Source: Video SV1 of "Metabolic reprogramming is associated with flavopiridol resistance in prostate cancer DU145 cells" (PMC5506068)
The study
The authors keep human prostate cancer DU145 cells for weeks in 400 nM flavopiridol, a pan-cyclin-dependent-kinase inhibitor that kills most of them, follow the cells that remain, and compare the resulting line with untreated wild-type DU145 cells.

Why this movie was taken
It is cited, together with SV2, in the description of the second stage of the long drug exposure (about days 10 to 20), where remaining cells are compared with wild type. The caption is only "SV1", so the treatment is inferred: probably DU145 cells in 400 nM flavopiridol with 1 mM pyruvate; the exact day is not stated. It is a single-panel transmitted-light time-lapse (it looks like phase contrast) with no fluorescent marker, so colours report nothing specific. The black side bars are video borders. Frame interval, total duration and scale are not given for this movie, and no clock or scale bar is visible in the two frames seen. Many of the movie's frames are repeats.

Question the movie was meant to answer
What do the cells present at this stage look like, and do they move, divide or change shape over time?

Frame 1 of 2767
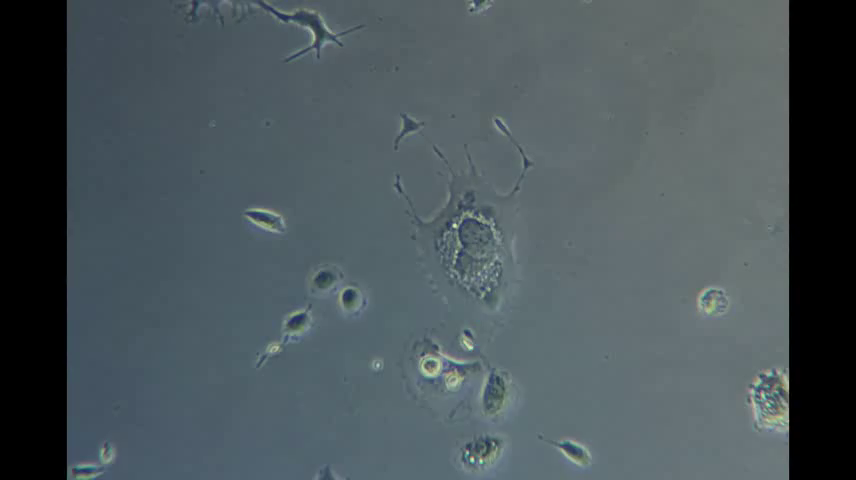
These are probably DU145 cells that have outlasted days of flavopiridol. DU145 is an epithelial prostate cancer line that, untreated, normally spreads into contacting islands and divides roughly daily. Flavopiridol blocks the CDKs that drive the cell cycle, and also CDK9, which releases RNA polymerase II into elongation. Cells therefore stop cycling and lose short-lived transcripts, including survival factors such as Mcl-1, and many die. The movie asks whether the remaining cells still move, reshape or divide.

The population is now sparse and strikingly mixed, with almost no epithelial contact. One giant cell lies spread into a very thin lamella; organelles or vesicles crowd around its large nuclear region, which looks two-lobed or binucleate. That would fit growth without division, or failed division, though one frame cannot show which. Its long beaded processes on one side may be retraction fibres left as its edge withdrew, or active extensions. Nearby cells are far smaller: some are spindle-shaped or tailed, others compact with a narrow skirt of cytoplasm, suggesting limited adhesion. A flat cell below the giant carries refractile round bodies, either vacuoles or cell remnants on or inside it. The coarsely granular, rounded cells are probably dying. Motility and division cannot yet be judged.

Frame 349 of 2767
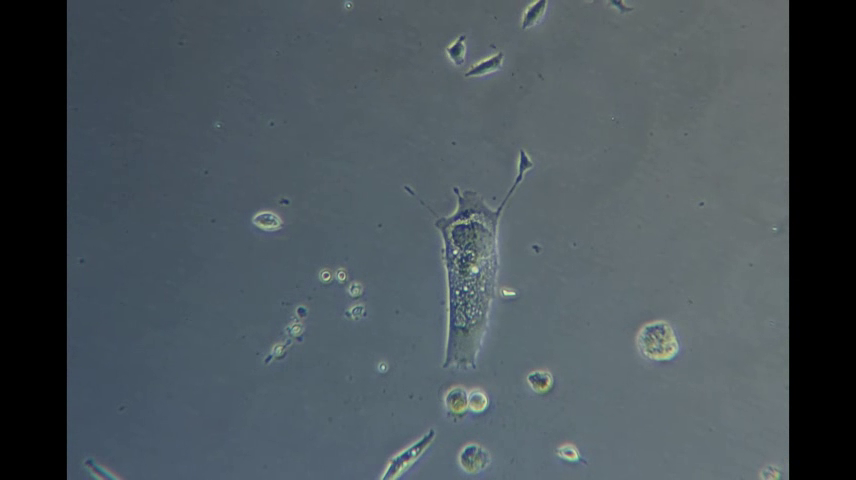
Some of these survivors are dividing, but their daughters do not last. Three compact skirted cells near the giant round up one after another into smooth bright spheres, and each becomes a pair. Two pairs first flatten into dark, skirted daughters, the sequence of mitosis and respreading, so fragmentation alone does not fit. The third cell blebs strongly and its pair stays shrunken. Soon the respread daughters round up too, leaving four tiny bodies that hold their places, probably dying. Some cells therefore passed the CDK block without gaining lasting viability.

The giant is alive and polarised: it turns from a broad sheet into a long column, pushing a fringed lamella away from its beaded processes, which shorten or disappear behind it. Actin-driven protrusion and myosin contraction probably drive this. It does not divide. The flat cell beside it rounds up abruptly with its refractile bodies, and the adjacent crescent-shaped cell rounds and blebs violently, probably dying.

The large granular cell first puts out spiky corners, so it was alive, then rounds. It reappears nearer the giant in one jump that alters many cells together, probably a recording gap, so migration is not shown.

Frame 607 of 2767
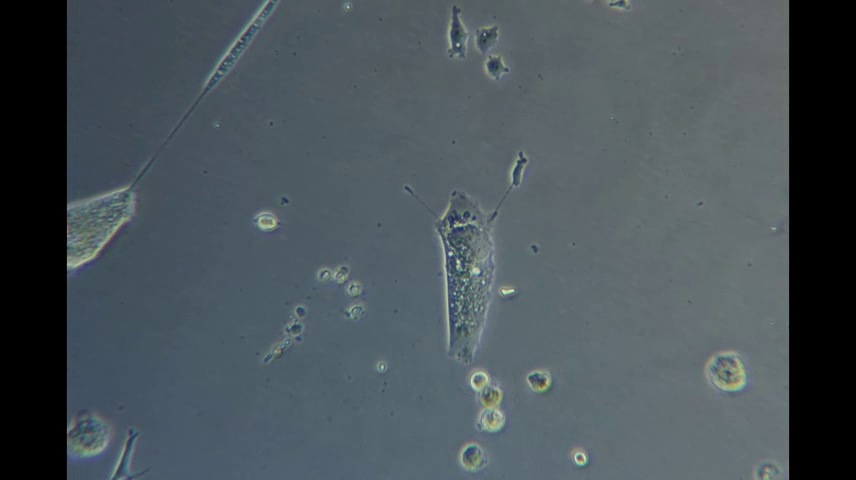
A small cell in the mobile group at the top divides. It draws in to a bright sphere, becomes an equal bright doublet in the same place beside its neighbour, and both daughters flatten and grow protrusions, so the group goes from two to three by mitosis rather than by arrival. These daughters stay spread, unlike the earlier ones.

The giant state is not one lone cell's: a second giant crosses the field while the first has stalled. The newcomer throws out spiky protrusions, then becomes a compact body trailing a long tether with a granular swelling, which thins as the body advances. Its rear adhesions probably release more slowly than its front moves. The first giant stays anchored by its processes and its lower edge narrows, so its motility is intermittent. Neither giant divides.

Other small cells decline. A spindle-shaped cell, probably the one from below, reaches the rounded pair beneath the giant and rounds up against it, through death or loss of adhesion. Two separate small cells also round up and shrink, and the four tiny bodies stay inert. The large granular cell shifts away from the giant early, then stops, round and without a leading edge, so it may be drifting loosely attached.

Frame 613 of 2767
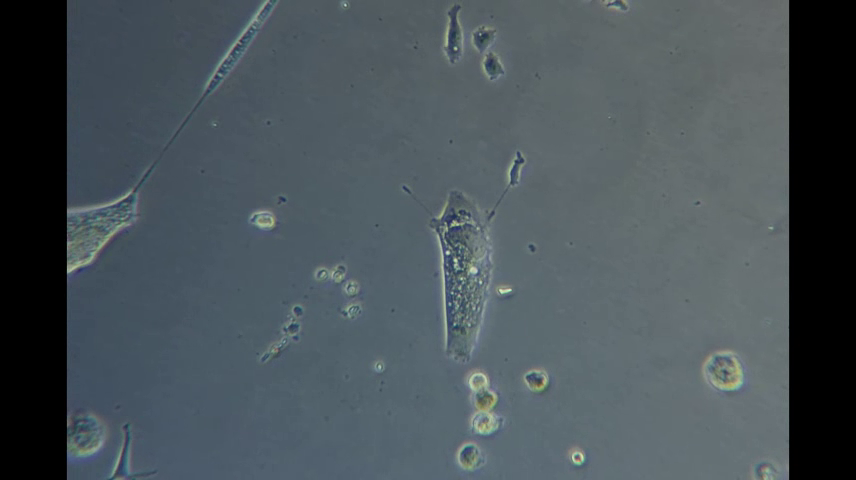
Over this very short interval the clearest activity is small, local reshaping, with no division or new death. The second giant's upper margin draws inward while its corner stays pulled toward the tether. An edge bowed between two anchor points fits actomyosin tension against adhesions that still hold, so the tether is probably under load rather than a passive remnant. The first giant keeps its shape and its two processes, still stalled.

Among the small cells, the mobile group at the top changes outline without separating: the long member smooths and the lowest loses its spiky edge, so their cortex is still active. The rounded cell between the tether and the first giant keeps small projections that change sides, and the rounded cells beneath that giant shift against each other. These could be blebs or weak protrusions, so I should not equate their rounding with completed death. The four tiny bodies remain inert.

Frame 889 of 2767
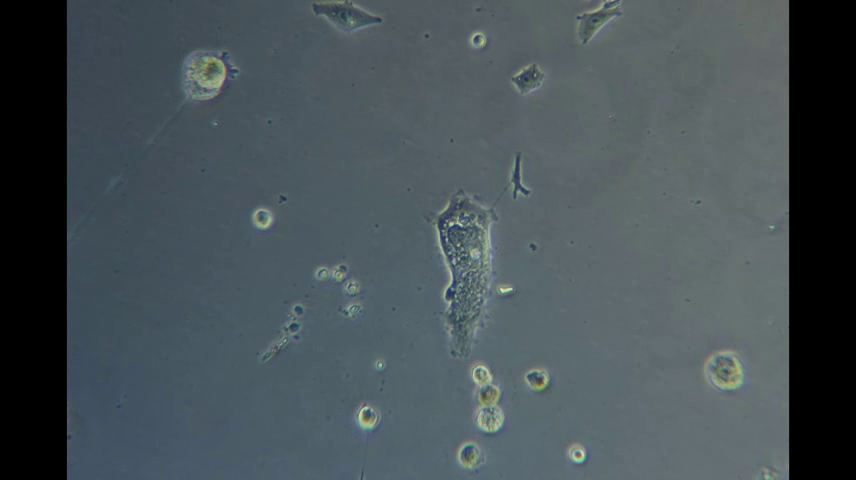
The second giant is being stretched between two ends that pull apart, which revises my reading of the tether as simply a trailing rear. Its broad body leaves on one side while the granular swelling moves out at the top, and the connecting thread thins almost to invisibility. Late in the interval, a large rounded cell with blebs on one side appears on that thread. It is probably the upper end, rounded up and drawn back as adhesion failed, though a different cell cannot be excluded. One giant tearing in two by traction or an incompletely separated pair could explain this; no mitosis was seen.

The first giant loses one process, and its flank then indents abruptly as its lower edge turns ragged, suggesting uneven contraction. The forked end of its other process reshapes on a thinning link, so it may be a small cell or living fragment.

The top group disperses: two members crawl apart, while the third rounds early and stays put. The rounded cell near the tether loses its projections, now favouring decline.

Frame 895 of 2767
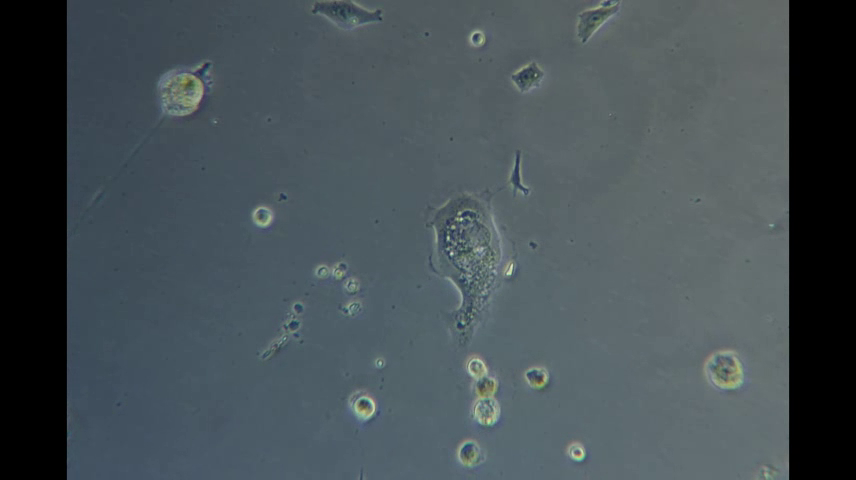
The stretched second giant is now recoiling: its rounded upper part is hauled along the tether toward the other end, and the granular swelling moves the same way. This strengthens the view that the rounded cell is connected to the tether, which still transmits force, although the other end is out of view. The projections on its far side are drawn out into a pointed tuft as the body leaves, so they are more likely trailing adhesions than the blebs I described.

The first giant respreads rather than declining. Thin lamella opens on both flanks around its nuclear region, while its lower part contracts into a short, curved tail. Actin-driven spreading at one end and actomyosin contraction at the other would explain this. Its link to the small forked cell fades, yet that cell holds its position and simplifies its fork, so it has its own adhesion. The rounded chain shifts slightly toward the shortening tail, perhaps tugged by it.

Below, a small cell loses most of its long thread and rounds up. No division is visible.

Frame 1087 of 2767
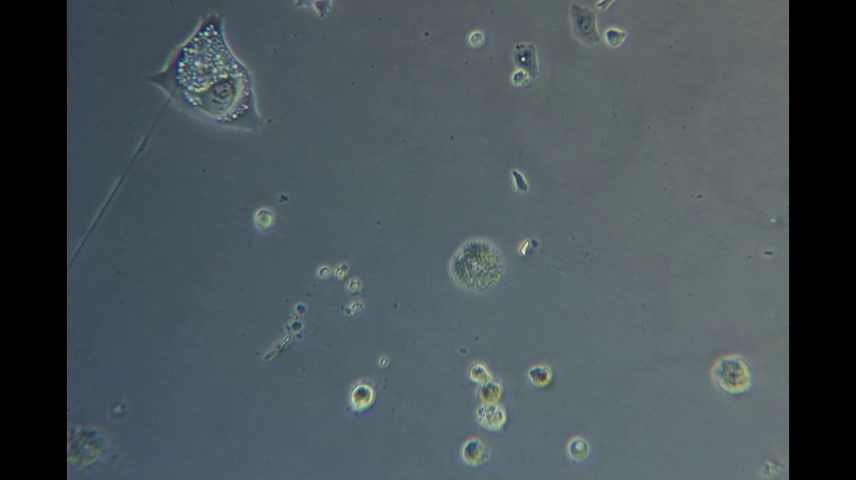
Two small cells at the top divide almost together, so cycling continues among these survivors. The angular one rounds into a smooth bright sphere, becomes a touching pair within one step, and one daughter respreads flat while the other stays small and round. The larger flat cell to its right narrows to a bright spindle at the same time, then yields a flat daughter with a clear nucleus and a rounded one still against it. No newcomer is needed to explain the extra cells.

The two giants diverge. The second, having recoiled, re-adheres and flattens: its rounded body opens over successive steps into a broad cell with three pointed, lamella-edged corners, exposing packed vesicles beside what looks like a large nucleus. An apparent nucleus of its own makes a torn-off fragment less likely. The tether stays straight and attached, so it probably still bears load.

The first giant collapses early: within a few short steps it loses all lamella, rounds into a smooth, bright-edged body, then abruptly becomes a smaller granular disc that stays put without protrusions or a furrow. This suggests death, perhaps by membrane failure, so the respreading I described was not lasting recovery. Lower down, a cell I described as rounding up re-extends and rounds again, so its rounding is reversible.

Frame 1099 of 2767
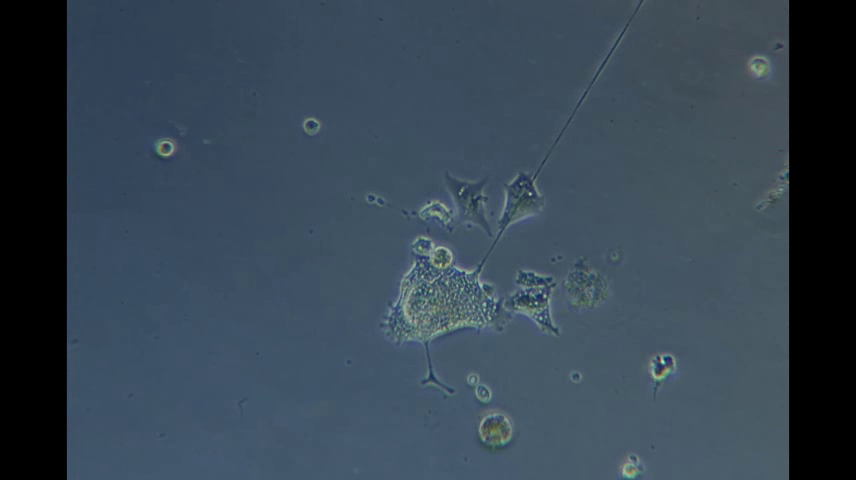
The tether now proves to join two giants: the view has moved along it within the same dish, as the granular remnant and beaded chain reappear in the same arrangement. Its far end meets the corner of a broad, vesicle-filled cell with what looks like its own large nucleus, a fringed edge and a forked process. Two nucleated ends favour incompletely separated sisters or a long bridge between neighbours over one giant being torn apart. A smaller spread cell lies along the thread, though whether it is continuous with it or merely touching is unclear. Several small spread cells cluster near this giant, but their origin is unseen.

Before the move, the second giant held its three-cornered shape while its tether stayed straight, consistent with sustained tension. The small cell low in that field extended a process again, confirming reversible rounding. Among the newly divided cells, the smaller daughter of the angular cell flattened slightly beside its reshaping sister, so both are alive. The other division's compact daughter instead rounded up brightly beside its flat, nucleated sister, so sisters differ in how well they readhere.

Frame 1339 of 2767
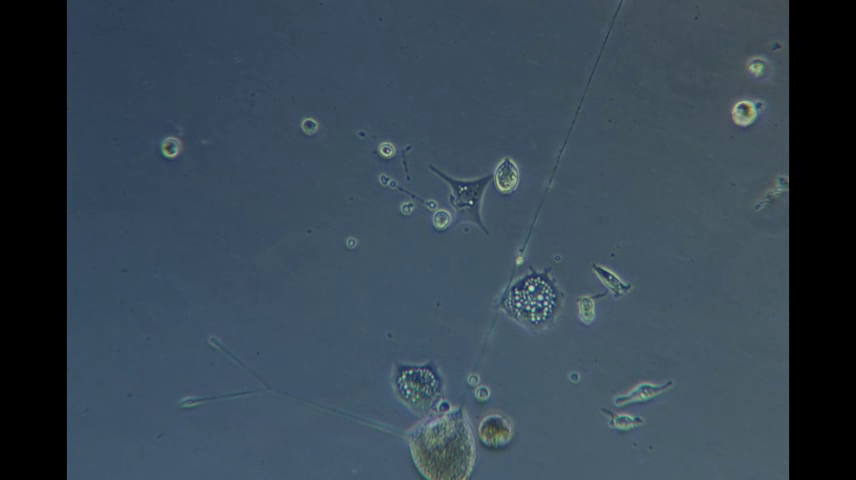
The tethered giant is motile in both directions: it narrows and advances along the tether, then reverses and crawls away behind a fringed lamella, drawing out long forked trailing fibres. Switching between front protrusion and rear contraction would explain this. The tether stays straight while pivoting past other cells, so it is probably a tense strand suspended above the dish, and it thins as the giant leaves. The small cell I thought might be continuous with it moves off early, so it was merely touching, and later rounds up. A rounded cell rides on the giant for most of the interval; whether it becomes the vesicle-filled cell now alongside is unclear.

A small cell to the giant's side stays attached while bright vacuoles enlarge and its outline rounds, suggesting stress or altered vesicle trafficking.

Further out, two small cells meet, round up and bleb in contact, and four bodies emerge in the same spot, then elongate and disperse as active cells. No other cell is seen to join them, so two near-synchronous divisions are probable, although the blebbing, touching bodies hide any furrow.

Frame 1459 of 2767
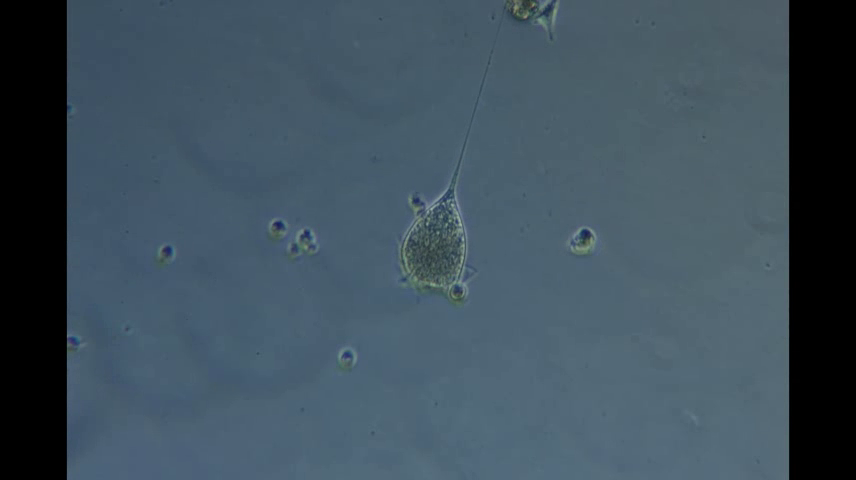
The tethered giant keeps crawling away, and its load shifts onto a single strand. It advances by roughly its own length while its forked trailing fibres stay behind on a fading link. Later the view appears to follow it: a teardrop-shaped giant, probably the same cell, lies farther out with a fringed leading edge. Its rear tapers smoothly into the tether, which suggests a tense strand continuous with the cell surface, though not necessarily shared cytoplasm.

In between, the view visits the tether's opposite end, probably the second giant. It has lost its three corners and become a rounded cell crowded with refractile vacuoles or droplets around what may be nuclear material. It barely moves while viewed, so stress or altered vesicle trafficking may accompany its stalling; death is not shown.

The smaller cells remain dynamic. One of the four active cells rounds up, then elongates again, while a rounded cell moves onto the star-shaped flat cell. I see no new division.

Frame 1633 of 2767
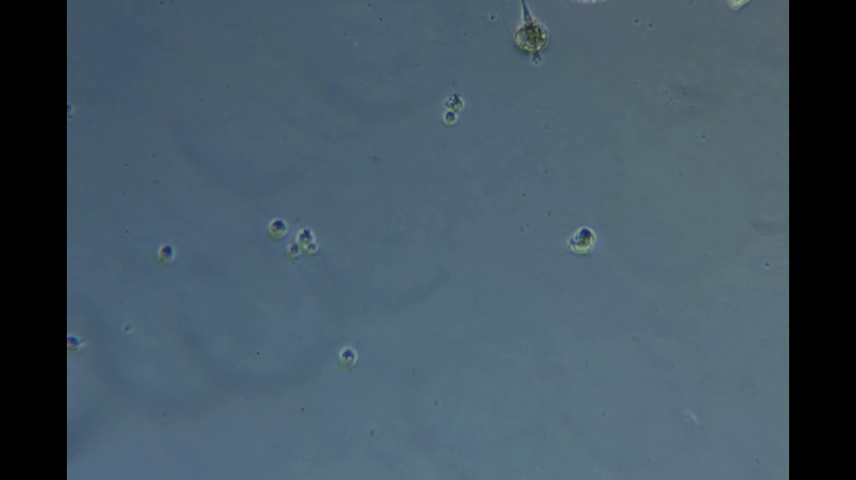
The tethered giant loses its grip and is hauled back along the tether. It first makes one last advance: its teardrop body fans into a broad front with spiky corners, still tapering into the taut strand, as protrusion outpaces rear pull. Then, within one short step, the whole cell sits more than a body length back, beside the vacuole-crowded cell through which the tether had run, and by the next step it has left the view. The scattered round cells keep their places, so the view did not move. Abrupt failure of front adhesions followed by recoil of a stretched, elastic tether explains this, as for the second giant, and shows the strand carried real tension. What happens beyond the view, including survival, is not shown.

A granular body with a small round one, and a separate round cell, remain just where the recoiling giant passed. They are probably the small bodies it had carried, shed as it left. The separate one shifts sideways and vanishes, so it was loosely attached.

Farther up, the vacuole-crowded cell rounds into view with a process above and a tuft below, after a tail beside it swept from side to side; its vacuoles do not preclude motility. The scattered round cells remain inert, and I see no clear division.

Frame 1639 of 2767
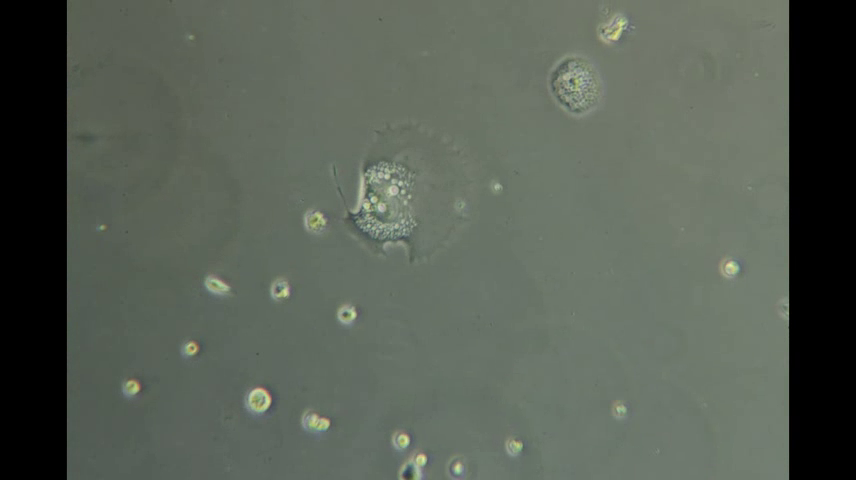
The movie now follows a new group of cells that cannot be matched to the earlier ones, and here too a giant coexists with many small cells. This giant stays spread: a broad lamella with a fringed edge extends to one side of its vesicle- and vacuole-crowded centre, while concave, bright-rimmed margins on the other side suggest edges under tension between adhesions. Its lower notch becomes shallower, probably through local respreading, and its side process thins. Abundant vacuoles therefore coexist with adhesion. The oval vacuolated cell nearby stays intact; its finer-looking vacuoles could reflect focus alone.

Small cells lose spread shape: the spindle shortens and thickens, and a pointed cell becomes rounder, through contraction or weakened adhesion. Floating cells, first seen as defocused rings, disappear as sharp rounded cells appear beside the giant and farther out, so some have probably settled from the medium. In this field, therefore, a new round cell alone is not evidence of division; a sphere becoming a doublet in place would be. No division is visible.

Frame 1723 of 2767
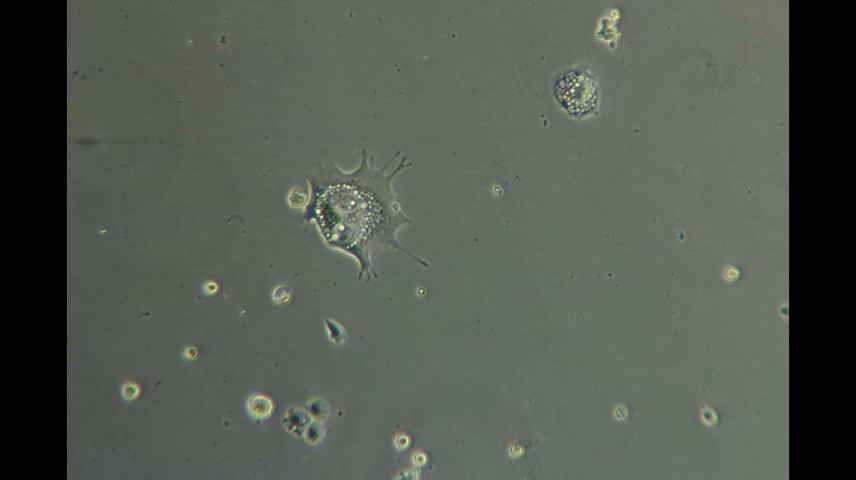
The giant abruptly gives up its spread state. Its broad lamella holds through most of the interval, becomes ragged, then collapses over a few short steps, first indenting at the edge and then shrinking to a star shape with concave margins and forked spikes. Actomyosin contraction has probably overcome weaker adhesions, leaving retraction fibres at those that still hold. A small body on the lamella is hauled inward with it, showing the pull directly. The cell stays attached and its flank meets a rounded neighbour; neither death nor division is shown.

As focus sharpens, two large oval compartments appear inside its vesicle ring, probably two nuclei. That favours failed cytokinesis or cell fusion, though neither was seen.

Among small cells, the rounded one below the giant flattens, becomes angular and keeps reshaping as it creeps away, so it is alive and adhering. The shortening spindle ends as a small sphere. The bright pair resolves into three touching bodies, two at first bright and one already dark and flat, and all three then flatten, so they are living cells rather than fragments. Division of one member is plausible, but the changing focus could have hidden a third cell. One newcomer probably settled from the medium.

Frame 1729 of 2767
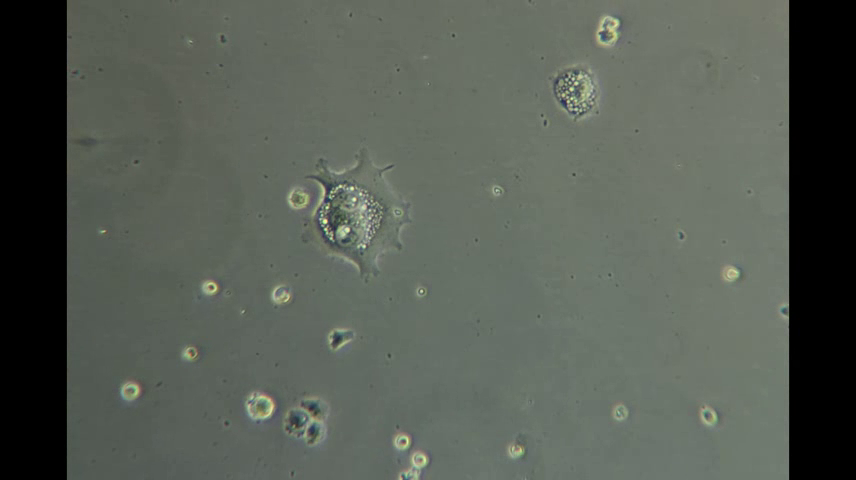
The giant is recovering from its collapse. Its forked spikes shorten step by step, the long one is lost, and thin lamella fills much of the space between them, including a faint skirt on the lower flank that had been drawn tight. Actin-driven protrusion is probably advancing between the remaining adhesions as contraction eases, although some spikes may simply have been reeled in. The collapse was therefore a reversible contraction rather than the start of death. The flank facing the rounded neighbour bows inward and separates from it while the neighbour stays put, so their contact was brief. The vacuole ring and the two probable nuclei persist, with no furrow.

The small angular cell below rounds, then extends a new point to one side, so its protrusion is still changing direction. The upper member of the dark trio flattens, and the bright cell beside it grows small bumps, either blebs or early protrusions. The ragged cluster at the top compacts into two lobes, which alone is not evidence of division. The scattered round cells stay inert.

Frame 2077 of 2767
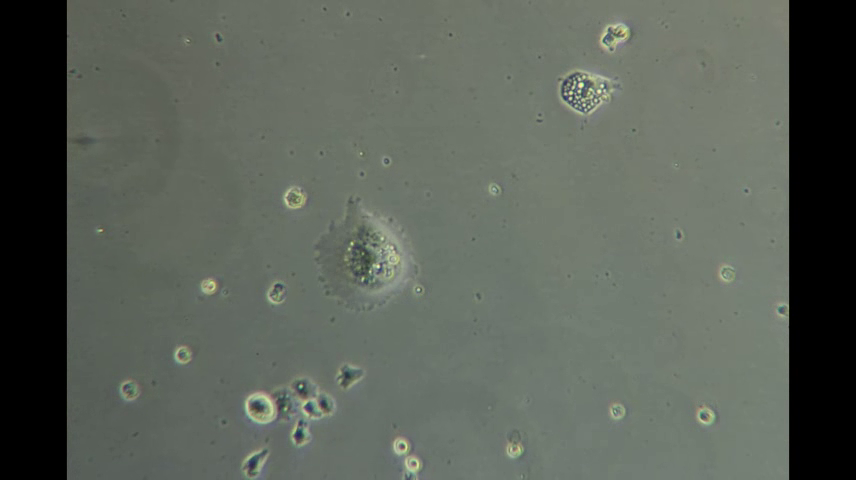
The dark trio doubles: each of its three cells divides once, giving six. The granular member rounds up against the large bright cell, becomes a touching pair and both halves flatten, one later crawling out as a spindle. Later the upper member and then its lower neighbour draw in and become doublets almost together, and their daughters mostly respread. The whole sequence happens in place, so arrivals or fragmentation need not be invoked, although chromosomes are not visible. These cells are cycling and are probably a small clone. The wandering angular cell visits them and leaves without dividing.

The giant's recovery was only one phase of a repeating contraction–spreading cycle. It draws back into a compact, bright-edged star smaller than before, then pushes out short spikes and finally a thin, fringed lamella almost all round. Actomyosin tension and actin-driven spreading probably alternate in dominance; it shifts only modestly and does not divide. The vacuole ring becomes less regular and the two probable nuclei harder to see, perhaps through flattening or focus.

The distant vacuolated cell extends corners, rounds, then grows a ragged margin, so its vacuoles do not prevent active adhesion. A small round cell below the giant becomes darker and two-lobed without moving, possibly fragmenting.

